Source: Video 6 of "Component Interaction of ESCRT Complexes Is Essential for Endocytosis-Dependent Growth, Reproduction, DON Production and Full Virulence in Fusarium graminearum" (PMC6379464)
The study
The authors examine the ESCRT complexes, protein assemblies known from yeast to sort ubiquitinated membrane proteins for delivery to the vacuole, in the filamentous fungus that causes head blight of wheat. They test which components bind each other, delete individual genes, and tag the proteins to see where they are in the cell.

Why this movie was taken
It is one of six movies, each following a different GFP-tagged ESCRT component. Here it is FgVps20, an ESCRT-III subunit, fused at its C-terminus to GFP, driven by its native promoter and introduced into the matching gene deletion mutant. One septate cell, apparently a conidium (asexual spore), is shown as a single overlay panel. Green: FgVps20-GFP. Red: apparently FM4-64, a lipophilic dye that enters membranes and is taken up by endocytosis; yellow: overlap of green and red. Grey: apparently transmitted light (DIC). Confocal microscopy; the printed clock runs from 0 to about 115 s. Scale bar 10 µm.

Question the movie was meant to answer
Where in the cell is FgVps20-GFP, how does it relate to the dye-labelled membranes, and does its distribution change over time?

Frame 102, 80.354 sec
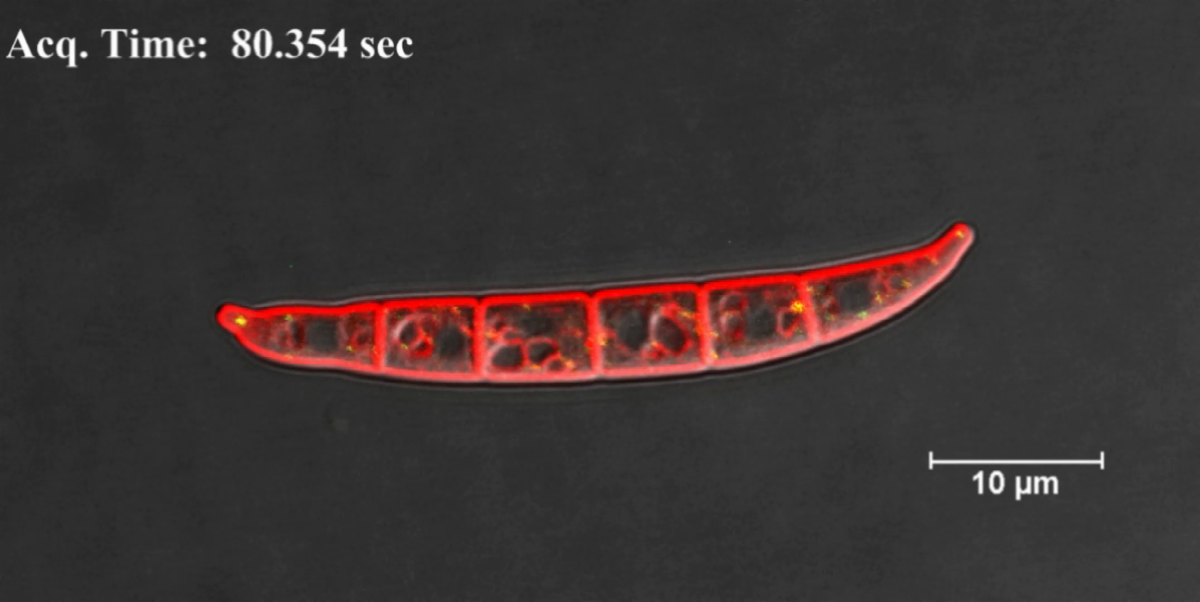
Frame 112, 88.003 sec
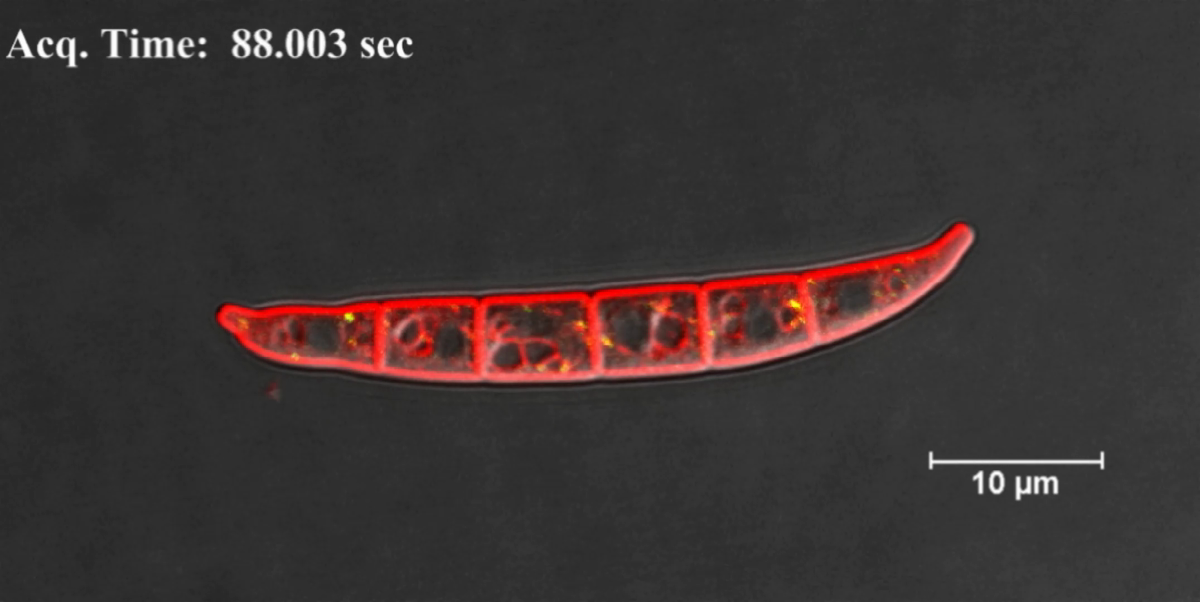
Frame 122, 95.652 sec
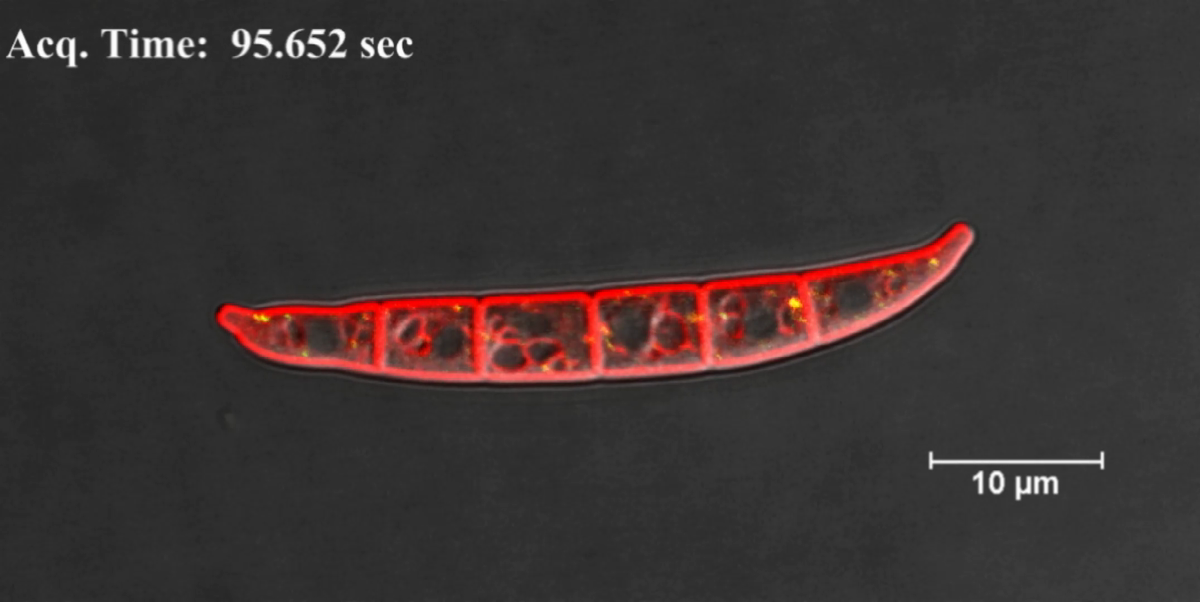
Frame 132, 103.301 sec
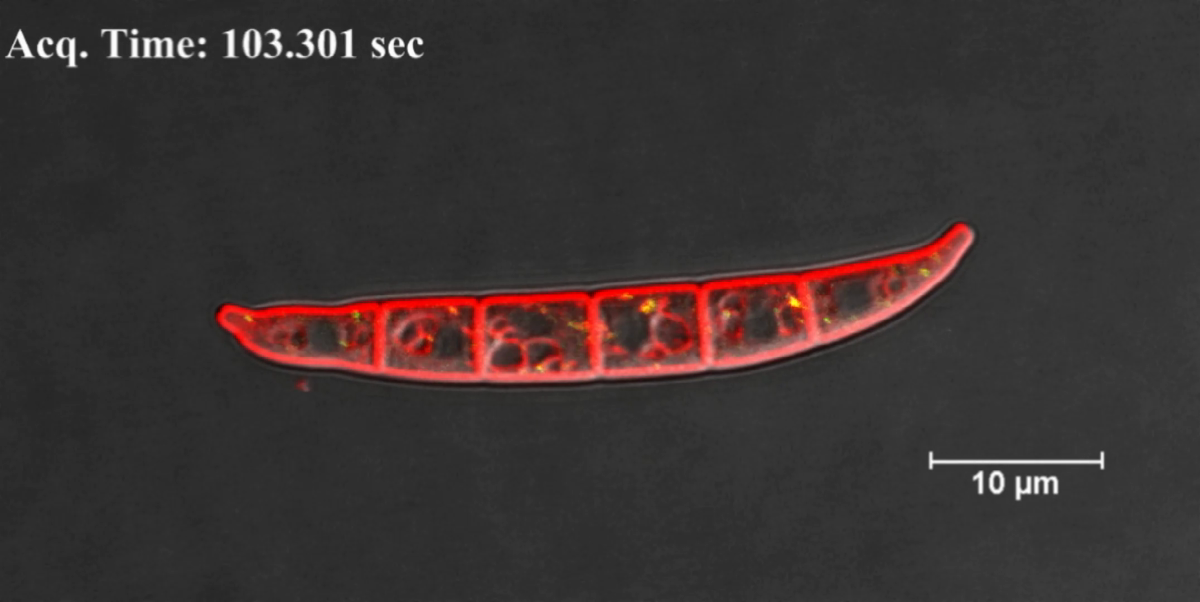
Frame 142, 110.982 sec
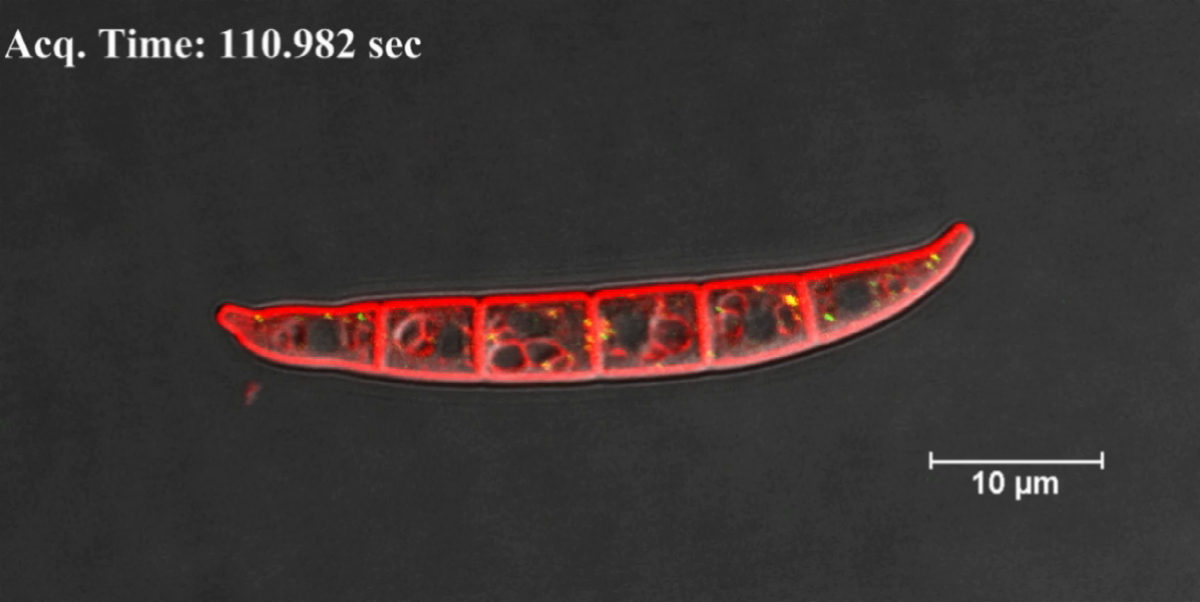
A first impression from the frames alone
Vps20 endosomes build up and disperse on both faces of one septum at about the same time. Frames: double-labelled puncta appear at mid-septum on the third's and then the fourth's face (76.5-80.4 s), on both faces at 84.2 s, and again strongly on both at 111.0 s. They are nearly gone from both by 114.8 s. Gain and loss on both sides is not what simple one-way transfer predicts. Established knowledge: ascomycete septa usually have a central pore, and septa can organise microtubules in some filamentous fungi. Inference: endosomes may be gathering at microtubule ends anchored near the pore, tethering at a pore-associated structure, exchanging in both directions, or reacting to a signal shared through the pore. Chance coincidence of two independent clusters is a real alternative with only two episodes.

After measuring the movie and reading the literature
Sorting bodies gather midway along fungal cross-walls
In six wheat-blight fungus spores, small bodies carrying membrane-sorting proteins were denser beside the middle of nearly all 31 internal cross-walls, on both sides, but overall the two sides did not fill and empty in step.

The first reader saw Vps20-GFP endosomes appear and vanish together on both faces of one septum. The gatherings are real; the coordination is not supported. Whether the site is the pore, and what causes the gathering, cannot be tested here: no pore, microtubule or cytosolic marker was imaged.

The movie holds 31 distinct images, one every 3.825 s. At the named septum both faces carry bright puncta at 84-88 s and 111 s. But the left face is still bright at 114.8 s, and similar puncta occur from the first seconds. The two faces correlate at r=0.39, which shifted controls often match (p=0.10); their frame-to-frame changes do not (r=0.05).

I measured 31 septa in six movies, one spore for each of six ESCRT subunits. Mean face-to-face correlation is 0.03 (p=0.23). Both faces are high together 43 times against 42.9 expected. Each face holds a punctum about 82% of the time, and both in 70%, as independence predicts. A 30% shared signal at every septum would have given 0.40. Coupling at a rare septum, or faster than 3.8 s, could be missed; two septa had raw r above 0.6, lost on differencing.

What stands out is place. GFP is about twice as strong beside the middle third of the septum as beside its outer parts, on 31 of 31 left faces and 30 of 31 right faces, though a few are barely above equality. Leaving out the discovery movie, it is 26 of 26 and 25 of 26. Two spots lie about 0.46 um either side of the wall. Puncta are four times denser there, and the excess is gone one zone further away. Red bleed-through is unlikely, since GFP dips on the stained wall.

Evidence against a special pore site: low-percentile GFP is also 1.8-1.9 times higher at mid-septum, so free cytoplasm may be concentrated there. Left and right peak positions do not match significantly. In hyphae only one of three apparent septa shows a cluster. The zones were chosen after seeing the pattern.

Septa anchor microtubule minus ends in Aspergillus, and Woronin bodies sit on both sides of the pore in Zymoseptoria, the nearest known pattern. I infer delivery to, or holding near, the pore on each side, at even odds with geometry. In the passages read, the paper describes only mobile puncta near vacuoles; nine searches found no report of ESCRT endosomes at mid-septum. A pore marker with a cytosolic fluorescent control would decide.

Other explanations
1. Coordinated build-up across the pore (first reader). For: both faces high at 84-88 and 111 s; focal r=0.39-0.45. Against: focal shift p=0.10, difference r=0.05-0.14, pooled r=0.03, joint-high images equal to chance. Sensitivity: mixing 30% shared signal into every septum would give mean r=0.40, so coupling common to all septa would show; rare coupling at one septum, or faster than 3.8 s, would not. About 0.08.
2. Geometry: nuclei and vacuoles confine cytoplasm and endosomes. For: low-percentile GFP also enriched 1.8-1.9 times; compartment middle depleted, where nuclei and vacuoles appear to sit. Against: outer-septum GFP stays flat right up to the septum, though rounded bodies should leave the corners free (inference); internal red dye 13-22 px away is only 1.18/1.05 times enriched against GFP 1.57/1.43. Not settled without a cytosolic marker. About 0.4 as main cause.
3. Bleed-through or display artefact from the red septum. Against: red runs the whole septum, GFP peaks only at mid-septum about 8 px to each side and dips on the wall. About 0.03.
4. Transfer through the pore. Lagged correlations are small (-0.13 to 0.08, no null computed); 3.8 s sampling is too slow. Untested.

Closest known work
Nearest: PMC5656841 (opened, passages): 3-4 Woronin bodies on each side of the pore, about 300 nm away, in Z. tritici. Same: organelles resident on both sides of a septum, similar distance. Differs: Woronin bodies, not ESCRT endosomes.
PMC9802684 (opened, passages): A. nidulans microtubule minus ends at septa; dynein gathers at septa when its cargo adaptor is overexpressed. Differs: dynein in engineered hyphae, not ESCRT endosomes in conidia.
PMC9882315 (opened, passages): Woronin bodies hitchhike on early endosomes and reside at septa. No septal endosome pool in the passages read.
PMC8689521 (opened, passages): FgBem1 at septal pores in F. graminearum; other PX proteins on endosomes.
PMC8303533 (opened, passages): microtubule-dependent cargo flow to septa in A. oryzae; ESCRT proteins late-endosome-like.
PMC10023807: septal protein screen, no ESCRT result in keyword hits. PMC10441910: FgRab5/7; septum only in dye staining. PMC4148197, PMC8730729: no septum matches.
Left as new: ESCRT-marked puncta enriched beside mid-septum on both faces in conidia, without pooled face-to-face synchrony.

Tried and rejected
Synchrony by raw correlation, frame differences, circular shifts, different-septum pairs, lags and joint-high counts: nothing pooled. Focal upper-septum r=0.55, p=0.03, differences r=0.62: the one result in favour of coupling that survives differencing; it is one of 15 uncorrected region tests and is not at mid-septum, where the claim lies, so it was not accepted. High raw r at two Video 3 septa (0.61, 0.65) vanished on differences. Matching left/right peak position as evidence of one pore: not significant. Trend over the movie: first and last thirds of pooled face signal alike (17.4/17.2 and 15.6/16.2). Not run: cytosolic, pore, microtubule or non-ESCRT control, none being available in the movies.

